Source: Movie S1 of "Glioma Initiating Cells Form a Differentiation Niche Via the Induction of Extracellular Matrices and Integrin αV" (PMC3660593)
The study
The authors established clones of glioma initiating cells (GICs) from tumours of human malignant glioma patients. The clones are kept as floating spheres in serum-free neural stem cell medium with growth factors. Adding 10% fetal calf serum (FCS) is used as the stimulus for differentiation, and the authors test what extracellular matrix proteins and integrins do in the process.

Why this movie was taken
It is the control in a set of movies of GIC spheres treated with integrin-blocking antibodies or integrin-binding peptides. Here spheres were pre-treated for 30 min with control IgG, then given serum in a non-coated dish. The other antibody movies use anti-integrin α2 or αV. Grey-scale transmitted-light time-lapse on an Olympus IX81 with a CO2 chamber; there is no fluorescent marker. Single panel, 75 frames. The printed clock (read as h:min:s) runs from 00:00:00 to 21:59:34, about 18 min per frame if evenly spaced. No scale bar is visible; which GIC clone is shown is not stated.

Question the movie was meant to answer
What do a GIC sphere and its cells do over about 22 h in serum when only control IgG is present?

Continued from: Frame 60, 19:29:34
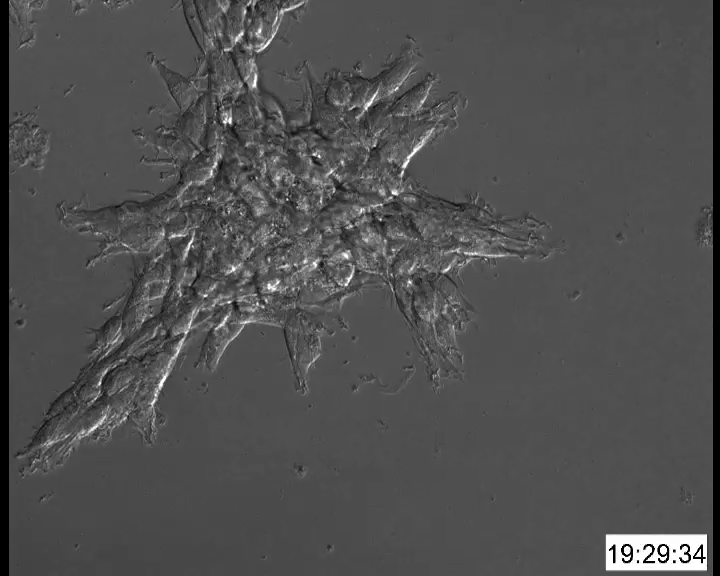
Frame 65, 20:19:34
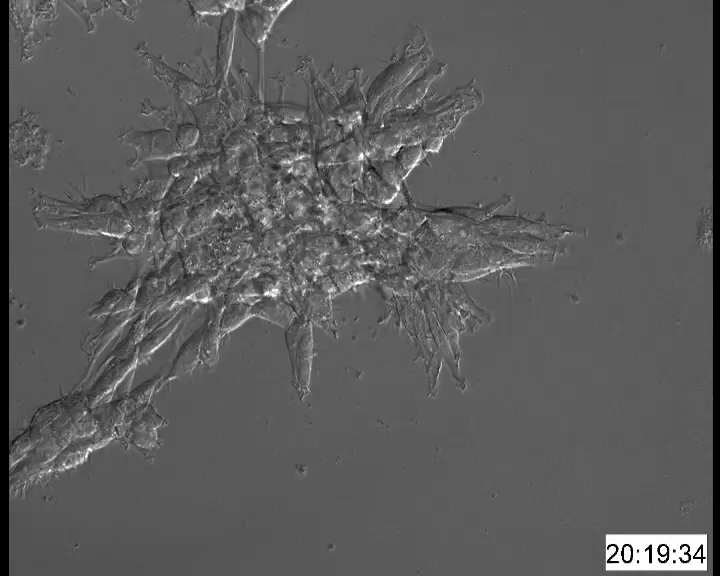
Cohesion is now yielding: whole groups of cells, rather than single cells, are pulling away from the colony. The upper-left arm splits into parallel strands from about 19:40. These thin steadily until, by 20:19, only a stretched spindle cell and one fine, straight thread, perhaps a cell's tail or a membrane tether, visibly link the outer group to the mass. In the lower-left stream, gaps open near the root by 19:59 and lengthen, leaving a packed leading group trailed by a few taut strands as its tip leaves view. The leading cells probably pull through integrin adhesions faster than the rear follows. Their junctions hold within each group, while those along the neck slip or break.

The left and right arms also advance, and more cells fill the left flank. The lower-right sheet instead separates into narrow spindles without reaching farther. The left foot on the lower margin joins the stream's root, leaving one clearly separate there. The prominent rounded cell at the upper right is no longer distinct after 19:59; no division is evident. Neither outward-moving group has visibly severed.

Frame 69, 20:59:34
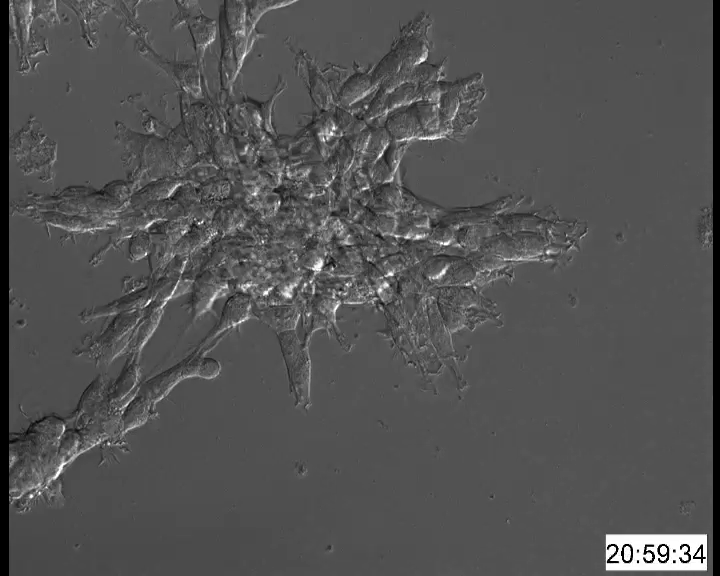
The colony keeps feeding its outgoing groups, so the links between them are being rebuilt as well as stretched, and it has now met cells arriving from elsewhere. At the upper-left neck, the fine thread is no longer distinct by 20:59. Elongated cells now span the gap and another hangs in it to the left, so my impression that this group was close to separating was premature. Follower cells are probably migrating along, or being pulled out by, those ahead through surviving junctions. Beside the neck, the spindle cell that once stood nearly clear of the mass reaches toward the spread cells advancing from the upper left. Their processes meet its tip by 20:49, and a continuous strand joins them by 20:59.

In the lower-left stream, the parallel strands gather into two main bridges with a wider gap between them. A foot beside the root loses its grip, becoming a smooth, rounded knob by 20:49, probably as tension overcame its integrin adhesions.

Cells in the upper-right patch pack into thick, ruffle-tipped lobes, while the left arm advances. The bays beside those lobes deepen, and the one toward the right arm gains a taut, concave rim, suggesting that tension is shared between anchored arms. No group has visibly severed.

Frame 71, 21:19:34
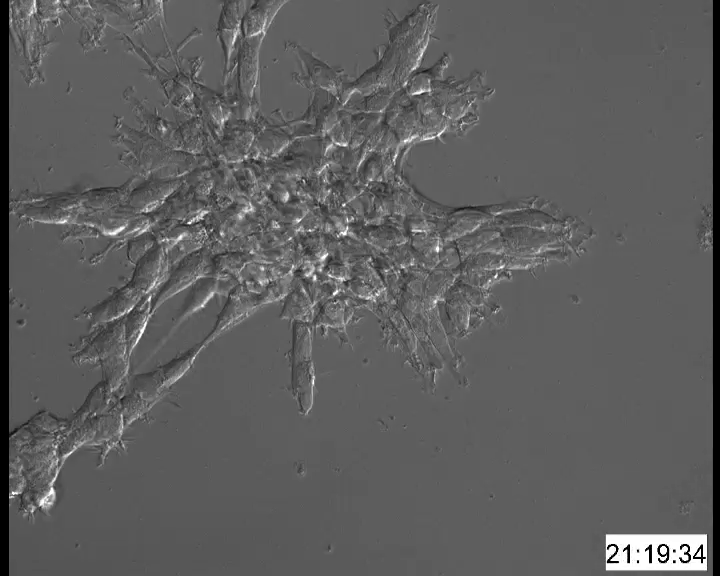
The colony keeps remodelling the links to its outgoing groups, with some routes strengthening as others thin. In the lower-left stream, the rounded knob persists at 21:09 but is gone by 21:19, leaving a smooth, spindle-shaped bridge. This fits the released foot being drawn back into the chain, probably by actomyosin contraction. Thicker cells now fill the other bridge near its root, and a faint tapered process lengthens across the gap between them, perhaps a follower trying to join.

At the upper-left neck, a thick elongated cell now dominates the right-hand link. To its left, fine taut strands run between the colony and the cells arriving from the upper left, so the two groups are now tethered but not yet merged. Beside the neck, a horn-like process retracts, leaving a smoother margin toward the upper-right patch, whose upper lobe lengthens outward.

The left arm shows how hard its cells can pull. A patch of material that had clung to the plastic since the start lies beside the arm at 20:59, is folded onto it at 21:09 and is no longer visible by 21:19, so the cells have probably torn it loose and gathered it in.

The main lower foot narrows from a wedge to a blunt finger while its tip holds, suggesting continued integrin anchorage as its neighbour shortens. No group has visibly severed.

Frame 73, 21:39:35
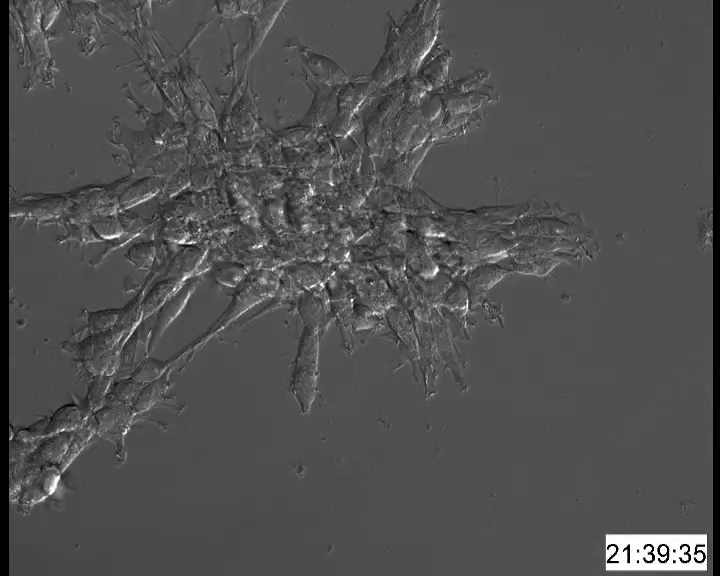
The outgoing groups are moving ahead of their followers again, so the links are stretched faster than they are refilled. At the upper-left neck, the thick right-hand link thins to taut strands by 21:39, with cell bodies bunched farther out and a tapered cell left at its root. Those bodies have probably been pulled outward by integrin-based traction, trailing their rears. On the left, by contrast, the fine strands to the arriving cells gain elongated cell bodies by 21:29, so the two colonies are now joined by cells as well as threads. Cells from either side may be using the tethers as tracks; which side they came from cannot be told.

In the lower-left stream, the inner bridge narrows to a long tail while cells beyond it shorten into a bead-like row. The faint process in the gap is now a distinct spindle cell, supporting a follower entering that space.

The main lower foot thickens toward its fixed tip and narrows behind, as if the cell body is moving forward over a held adhesion. The taut rim between the upper-right lobes and right arm gives way to an angular, partly filled bay, so that tension was probably redistributed. No group has visibly severed.

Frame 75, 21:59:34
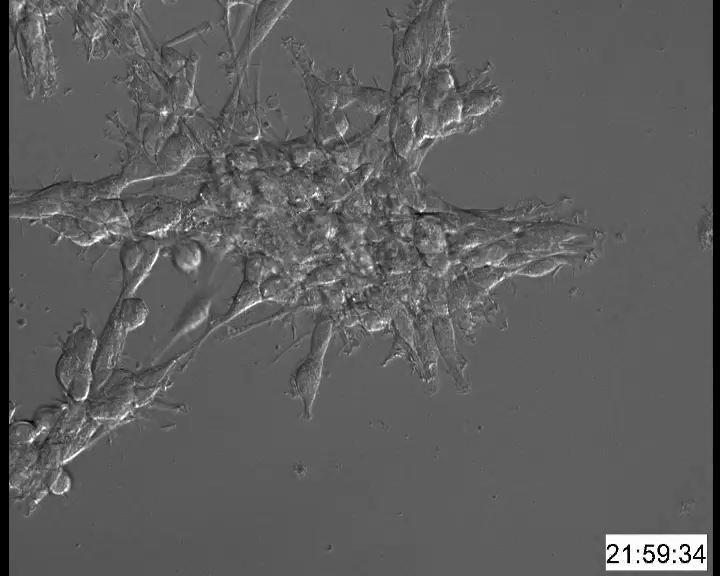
The colony ends the movie still dispersing as connected groups, with some necks thinning as cells move or are pulled outward. In the lower-left stream, the outer bridge goes from a packed strand to a narrow neck carrying separate, swollen bodies, probably because loosened cell contacts and substrate grip let them round up. The spindle cell in the gap is now blurred, so it may hang above the plastic; I was too quick to read it as a follower crawling in. A rounded cell stands at the stream's margin, but no division is visible.

At the upper left, the link to the arriving cells widens into a bridge of several cell bodies, so the two colonies are starting to merge there, while the right link to the outgoing group thins to fine strands. The lower foot narrows further behind a body displaced toward its slightly advanced tip, supporting forward movement on held adhesions. The upper-right lobes gain rounder cells on a slimmer base.

With control IgG, then, the sphere attaches after a delay, spreads into a star-shaped colony and joins a neighbour. No group has visibly severed within view, and without a marker, differentiation cannot be judged.

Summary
Glioma initiating cells balance cell–cell cohesion in a floating sphere against grip on the dish, probably through integrins binding adsorbed serum proteins or matrix they secrete. For about 7 h in serum the sphere stayed rounded and mobile, its surface cells extending spikes and blebs. By 08:50 its position had become nearly fixed, and by 10:30 a basal skirt surrounded it. Separate fronts persisted from about 12:10, and between 14:20 and 16:30 they lengthened into a star while flank cells appeared to descend into the base. Elongated cells then aligned along the arms, and by 19:29 the visible footprint was about four times that of the sphere and the centre looked thinner, although the drop in focus by 17:49 makes the timing of flattening uncertain. From about 19:40 whole groups of cells pulled outward, and their connecting strands were repeatedly thinned and refilled until 21:59. Meanwhile spread cells from elsewhere, possibly the second sphere, reached the colony at the upper left by 20:49 and were joined to it by a bridge of cells at the end. Actin protrusion and actomyosin pulling probably drove this, but neither was labelled. Cohesion was never visibly overcome: no cell or group clearly severed within view.

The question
In serum with control IgG, this sphere attaches after a delay, and its cells elongate and move out collectively, turning a compact ball into a spread, star-shaped colony still joined by strands. The movie answers this clearly for one sphere: compare the compact sphere at 00:00, basal skirt at 13:50, star at 16:30, elongated arms at 19:29 and stretched bridges at 21:59. It answers only partly for GICs generally, because one sphere of an unstated clone is followed, the upper-left arm's tip leaves view from about 16:00 and the lower-left tip from about 20:00. Alone, it cannot show which integrin or matrix protein is needed. In the companion movies the anti-α2 sphere also spreads into a star, whereas the anti-αV sphere stays compact and its footprint grows only about 1.5-fold by 21:59, against more than fivefold here. That points to αV integrins, though with one main sphere in each movie. Whether the cells differentiate needs markers.

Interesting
1. Anchorage came hours after surface protrusions: spikes were present early, but the sphere kept moving until about 07:10. The cells may first need to deposit matrix or change their adhesion machinery. The delay is clear here, the cause a guess, and it probably varies between spheres, since the anti-α2 sphere already had an arm by 10:30. Pre-coating dishes with vitronectin, fibronectin or laminin, or blocking secretion, would test whether matrix is limiting.

2. Cells left as multicellular streams along a few axes, not as an even ring or single cells. Leading cells may set direction while junctions recruit followers. I am fairly sure of the collective pattern, but not of leadership. Mosaic labelling, ablation of tip cells and cadherin blockade would test it.

3. Stretched links exchanged support, with strands thinning and refilling, and after 21:39 bodies swelled along a narrow bridge. At the upper left, part of the refilling was a new bridge to incoming cells, so contact between colonies may also guide where cells go. Around 21:09 the left arm apparently pulled in a patch stuck to the plastic, so traction is probably strong. I am moderately sure of the exchange, less of the mechanism, since some cells may sit above the plastic. Confocal imaging with membrane and adhesion labels, one colour per sphere, strand cutting and myosin inhibition would help.

